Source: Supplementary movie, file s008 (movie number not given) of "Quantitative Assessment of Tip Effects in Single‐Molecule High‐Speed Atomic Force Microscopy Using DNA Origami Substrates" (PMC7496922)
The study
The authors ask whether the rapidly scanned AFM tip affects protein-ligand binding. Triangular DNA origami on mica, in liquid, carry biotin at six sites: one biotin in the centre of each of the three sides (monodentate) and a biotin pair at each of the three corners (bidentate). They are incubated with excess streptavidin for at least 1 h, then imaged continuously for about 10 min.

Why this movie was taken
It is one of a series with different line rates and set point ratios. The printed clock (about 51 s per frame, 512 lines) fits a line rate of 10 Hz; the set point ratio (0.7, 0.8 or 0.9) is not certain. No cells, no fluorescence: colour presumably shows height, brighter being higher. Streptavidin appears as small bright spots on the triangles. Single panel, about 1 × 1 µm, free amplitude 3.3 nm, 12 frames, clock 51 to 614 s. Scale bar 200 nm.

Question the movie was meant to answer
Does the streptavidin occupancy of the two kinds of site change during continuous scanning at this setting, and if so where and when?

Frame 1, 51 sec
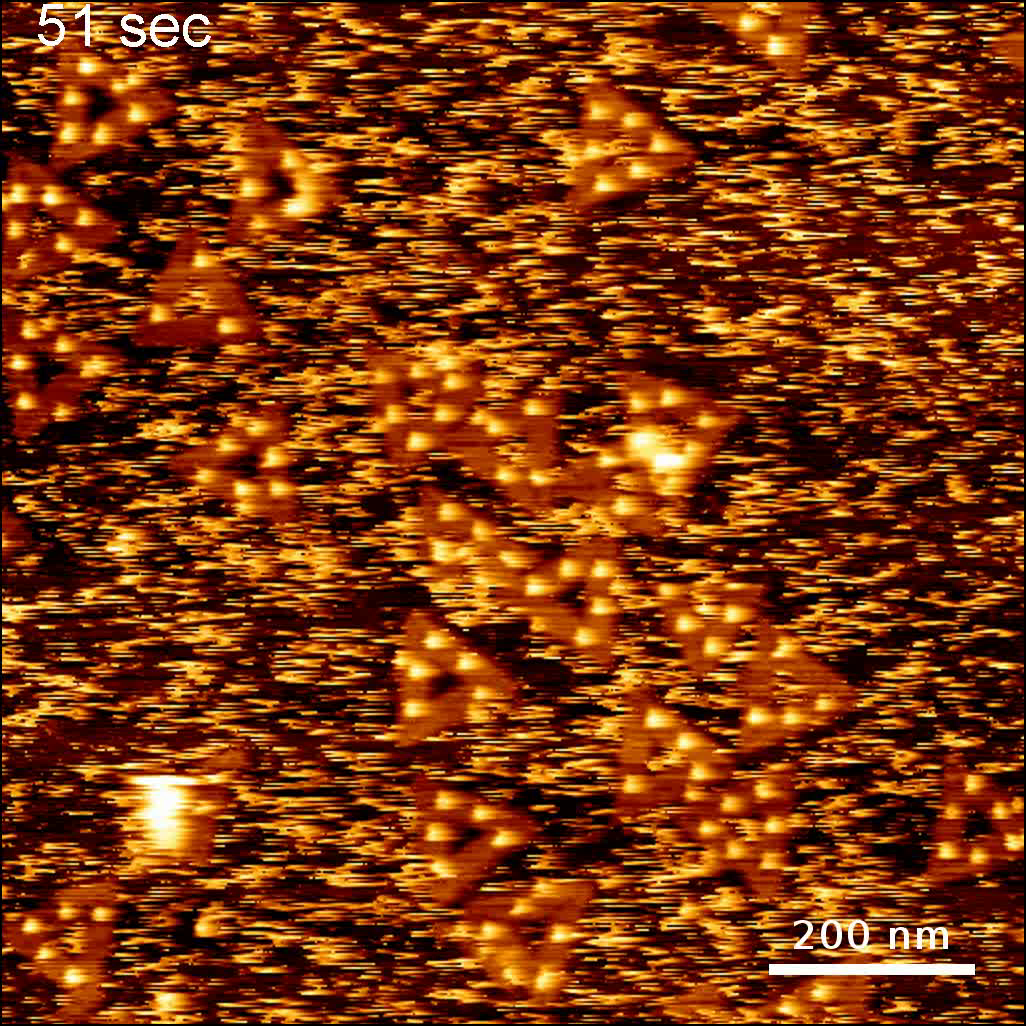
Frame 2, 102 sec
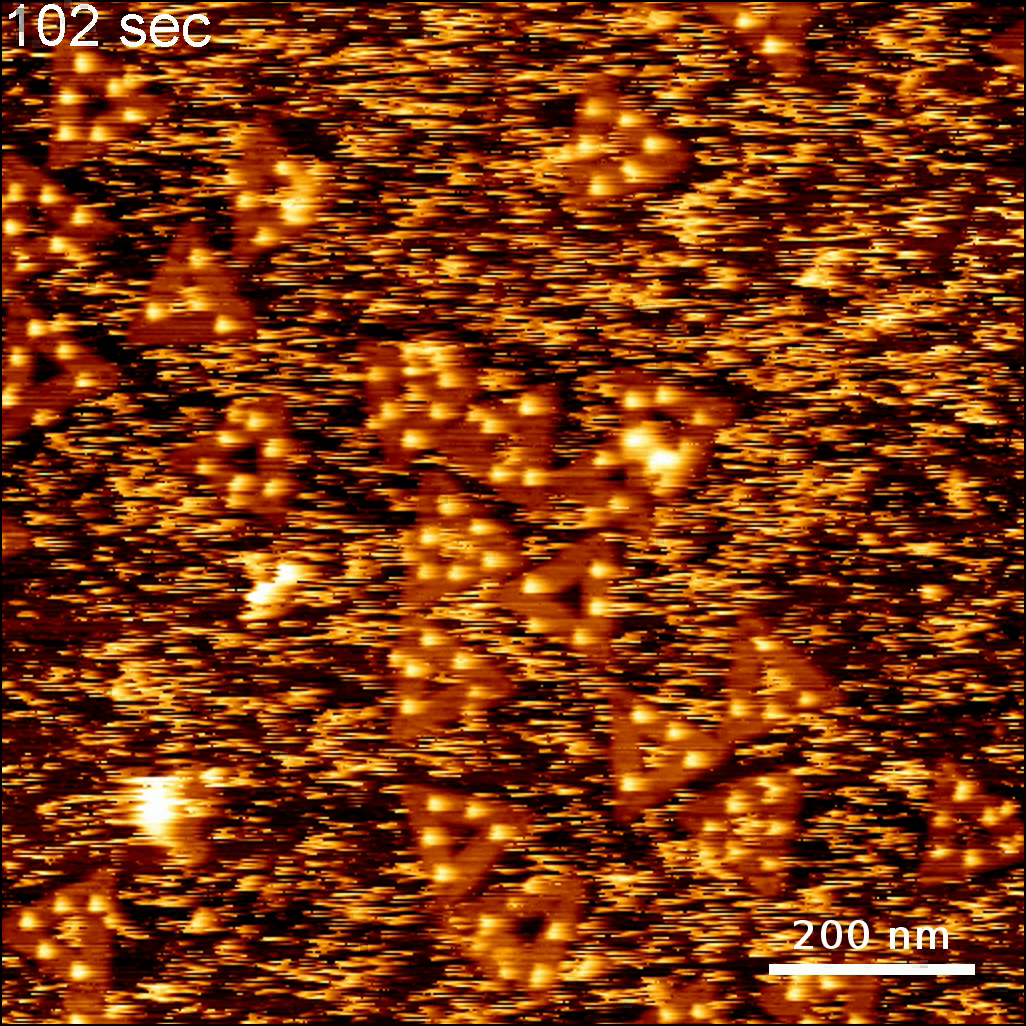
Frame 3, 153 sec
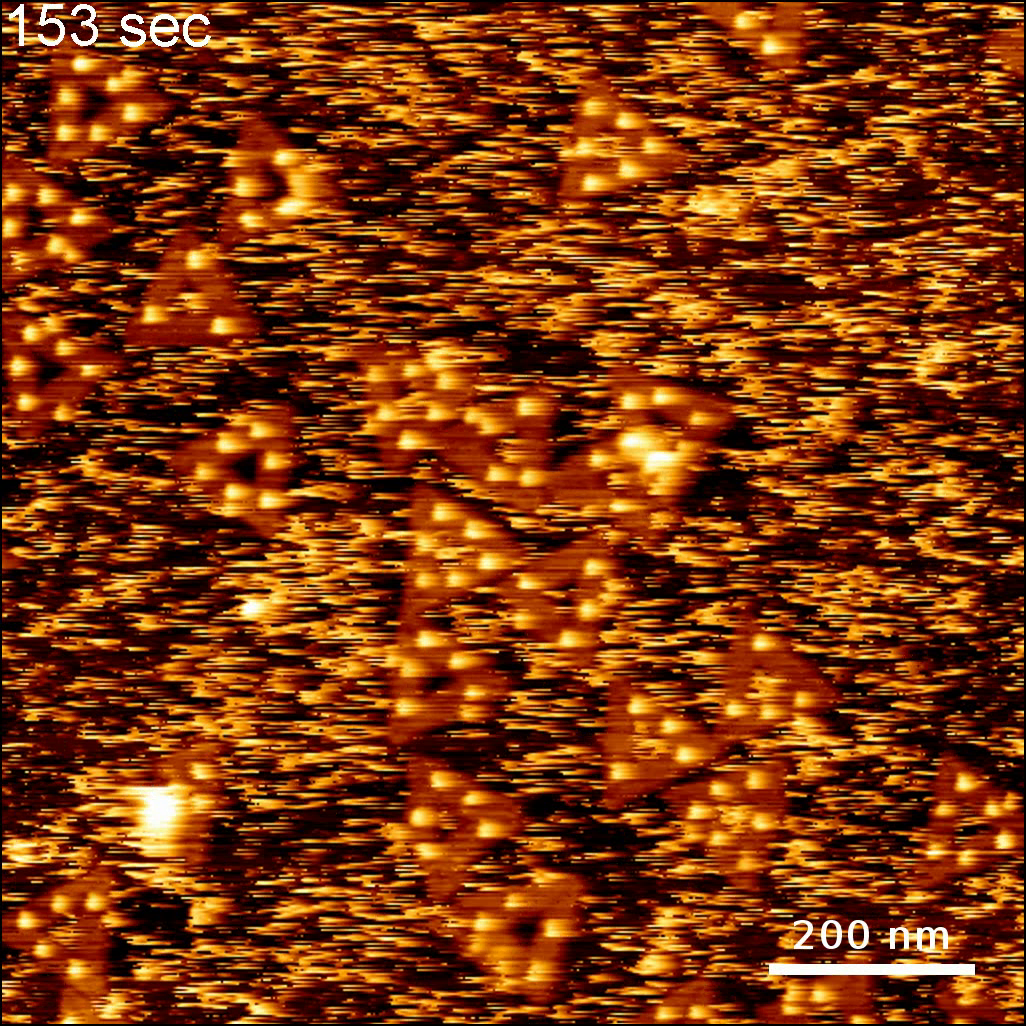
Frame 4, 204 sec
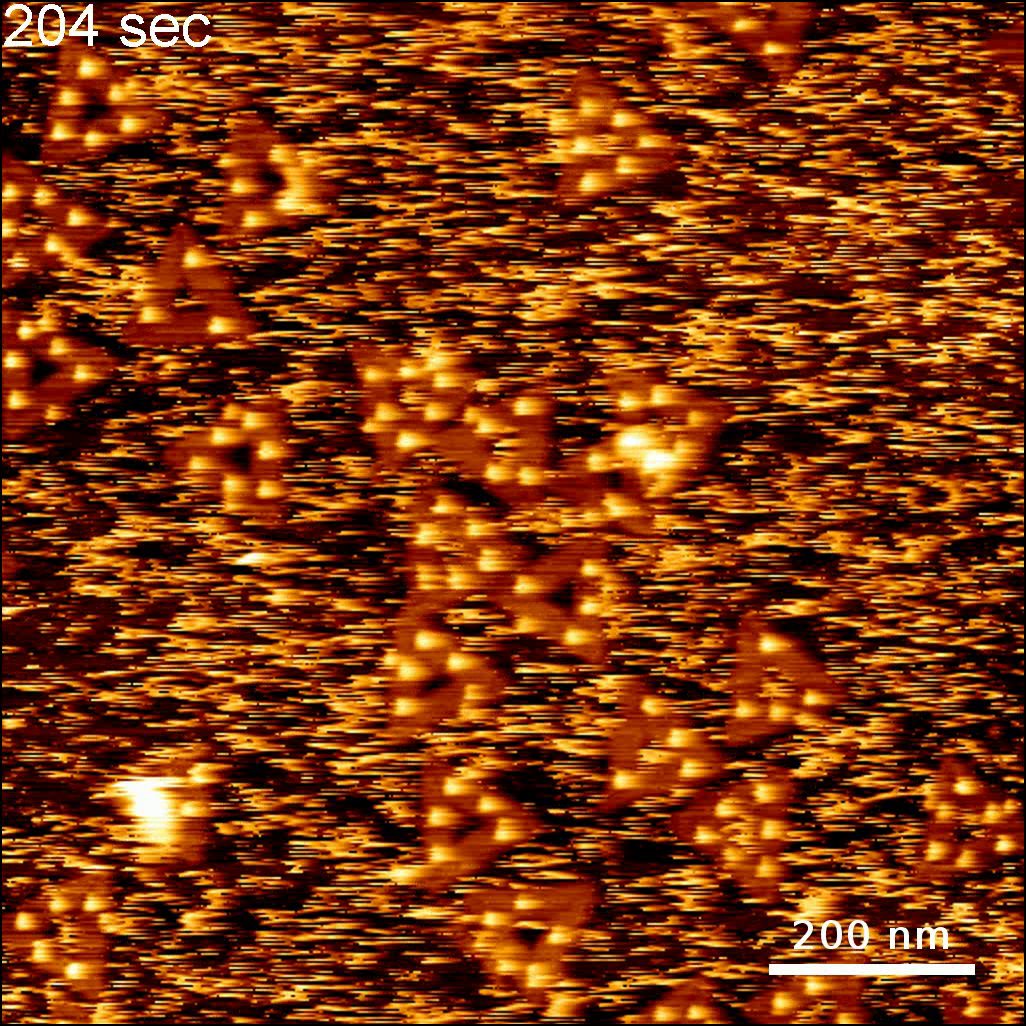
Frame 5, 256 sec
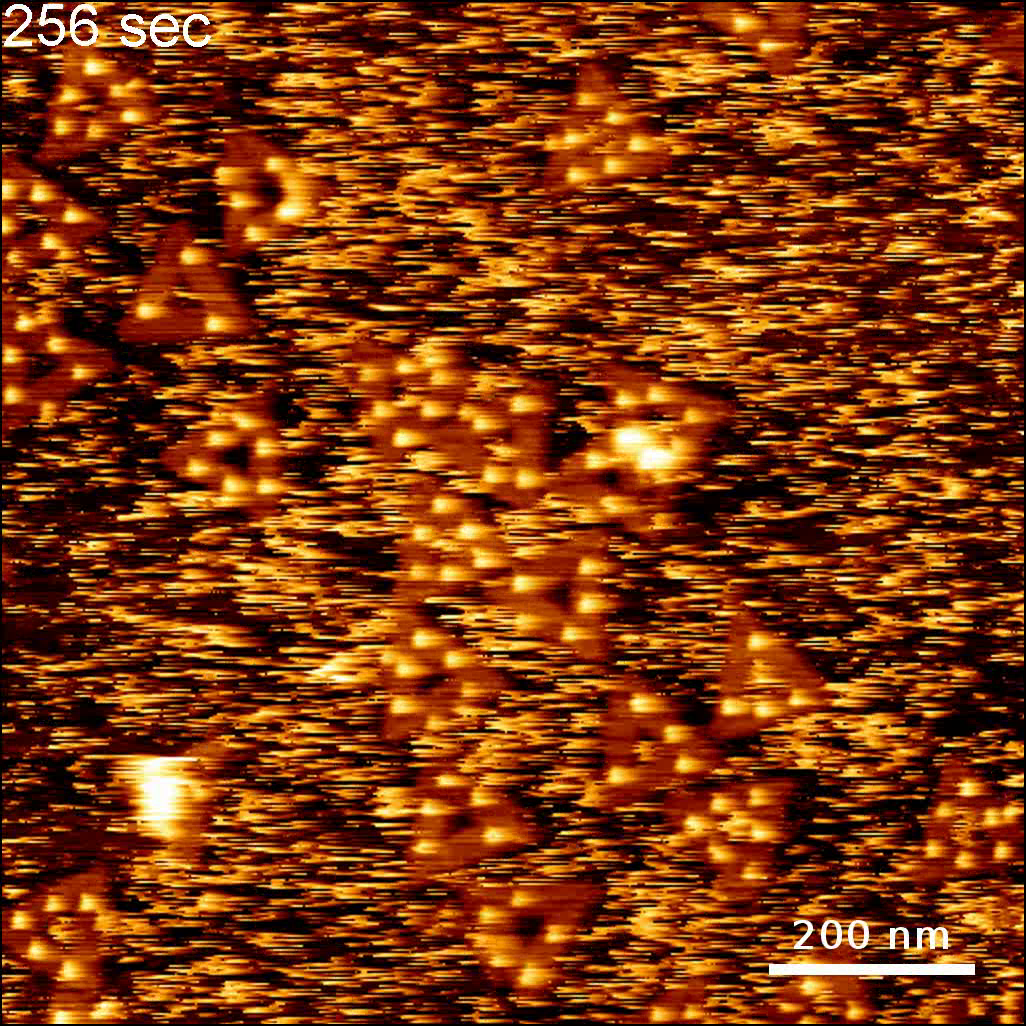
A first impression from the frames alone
One single-biotin site empties between the first two scans and stays empty for the rest of the movie. Seen: the upper side protein is present at 51 s, missing at 102 s and not clearly back in any later scan, while the other addresses on the same triangle stay raised. Established: biotin-streptavidin normally dissociates over hours or longer, and an intact biotin with free streptavidin nearby should be able to rebind. Inference: loss without refilling fits removal of the whole biotinylated strand, or the biotin being dragged out of reach, better than simple bond opening. Fast rebinding and re-loss between scans, or very little free protein, remain possible. It is a single event, so it gives no rate.

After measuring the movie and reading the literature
One protein spot disappears and never comes back
On one DNA triangle, a single protein held by one biotin is present in the first scan and absent in the next eleven, a real loss of the kind this paper attributes to the microscope tip, although its cause was not tested here and the paper's own graph for this setting shows no losses.

The cause of this loss and the state of the emptied site cannot be tested in this movie: there is no unscanned control, raw height, retrace or added protein. What can be tested is the loss itself, and it is real, for one site.

On the triangle near the centre of the cluster, the upper-side spot is as bright as its neighbours in the first scan and at the level of bare DNA in 11 of 11 later scans: 185, then 47-73, with scaffold at 49-86 over the movie. It covers about ten scan lines in the first image, so it is not a streak. Its position fits the three-fold pattern of single-biotin addresses to about 3 px, although the dim sixth spot is off its address. Of 16 losses flagged by the screen, all viewed, it is the only clear one, against roughly 70 stable spots on triangles.

The movie is the 10 Hz, set point ratio 0.9 series, identified from Figure S3. For it the paper plots 100% occupancy for five selected triangles. This triangle, fully decorated by eye at the start, evidently does not contribute its loss. That is a small caveat about a selected sample; it does not overturn the trend.

The kind of event is the paper's headline: Figure 1b shows a single-biotin site emptied at about 250 s and never refilled. An independent study, PMC11475364, reports similar loss under the tip. At 10 Hz I found one lasting loss in the set point 0.8 movie and none clear among eight candidates viewed at 0.7. What remains new is one case at the gentlest nominal setting.

Why it stays empty is open. Nominal streptavidin exceeds biotin and the tip covers the spot about one second per 51 s scan, so by inference a changed address is somewhat favoured. Evidence against reading this as destruction: a site in the 0.8 movie refilled once before emptying again, my test for late filling gave no usable answer, and the paper offers a shielded spacer. A neighbouring whole triangle also vanished in the same interval, so a local disturbance may be the trigger.

Verdict: observation confirmed; tip-assisted removal likely but inferred; strand loss merely possible. Adding fresh streptavidin without scanning, then re-imaging, would separate a destroyed site from an intact one.

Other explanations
What kept the site empty (all untested, n = 1):
1. Biotin or T4 spacer in a shielded conformation (the paper's idea). For: proposed in print, needs little force. Against: the paper uses it to explain recovery; none seen here in 512 s. About 0.35.
2. Intact site that did not refill in time or was emptied again. For: the paper's explanation of Figure 1b; the s020 site that refills and empties again. Against: nominal 20 nM protein and about 50 s free of the tip per scan. About 0.3.
3. Biotinylated strand pulled out, or spacer or biotin broken. For: no refilling; general knowledge that shearing a short duplex need not take more force than rupturing streptavidin-biotin. Against: no scaffold gap resolvable; nothing separates it from 1. About 0.15.
4. Protein held non-specifically where biotin was never usable. For: about 16% of staples missing on average in a different origami (PMC5913233). Against: spot within 3 px of the symmetric address. About 0.1.
5. Noise, drift or mis-registration. Against: 10 contiguous lines, residual at most 1.7 px, stable neighbours. Below 0.03.
What caused the loss: damage or a push linked to the neighbouring triangle leaving is compatible with 1-3; spontaneous dissociation is unlikely for any one site in 51 s (bulk off-rate about 1e-6 per s, quoted in PMC11475364) but not excluded.

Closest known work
Nearest: PMC7496922 (source, opened): same assay, same event type in Figure 1b at 50 Hz. Left as new: one such loss at 10 Hz, set point ratio 0.9, in a movie plotted as loss-free.
PMC11475364 (opened by passages): streptavidin on biotinylated DNA origami by fast AFM; monodentate occupancy falls about 40% despite possible rebinding, attributed to tip stress; constant-off sites could be missing or unlabelled staples. Differs: 20 frames per second, other origami; no strand removal claimed in the passages read.
PMC5913233 (opened by passages): strand incorporation 48-95% by DNA-PAINT; concerns assembly, not loss under a tip.
PMC12257290 (opened by passages): yields of streptavidin arrays limited by spacing and crowding; no loss under scanning in the passages read.
Searches for AFM-driven removal of a staple or biotinylated strand gave no direct match.

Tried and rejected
A first automatic screen printed nothing and was replaced. Its raw counts are not rates: 15 of the 16 losses flagged in this movie were movement, label text or noise, and its 87 stable peaks include 11 on text or aggregates. A time-reversed screen for late filling, meant as a test for free protein, gave only movement and noise among the top seven shown per movie, so that test failed to answer. Streak, noise and mis-registration were tested and rejected for the frame 1 spot. Not possible here: raw height, retrace, unscanned control, added streptavidin.

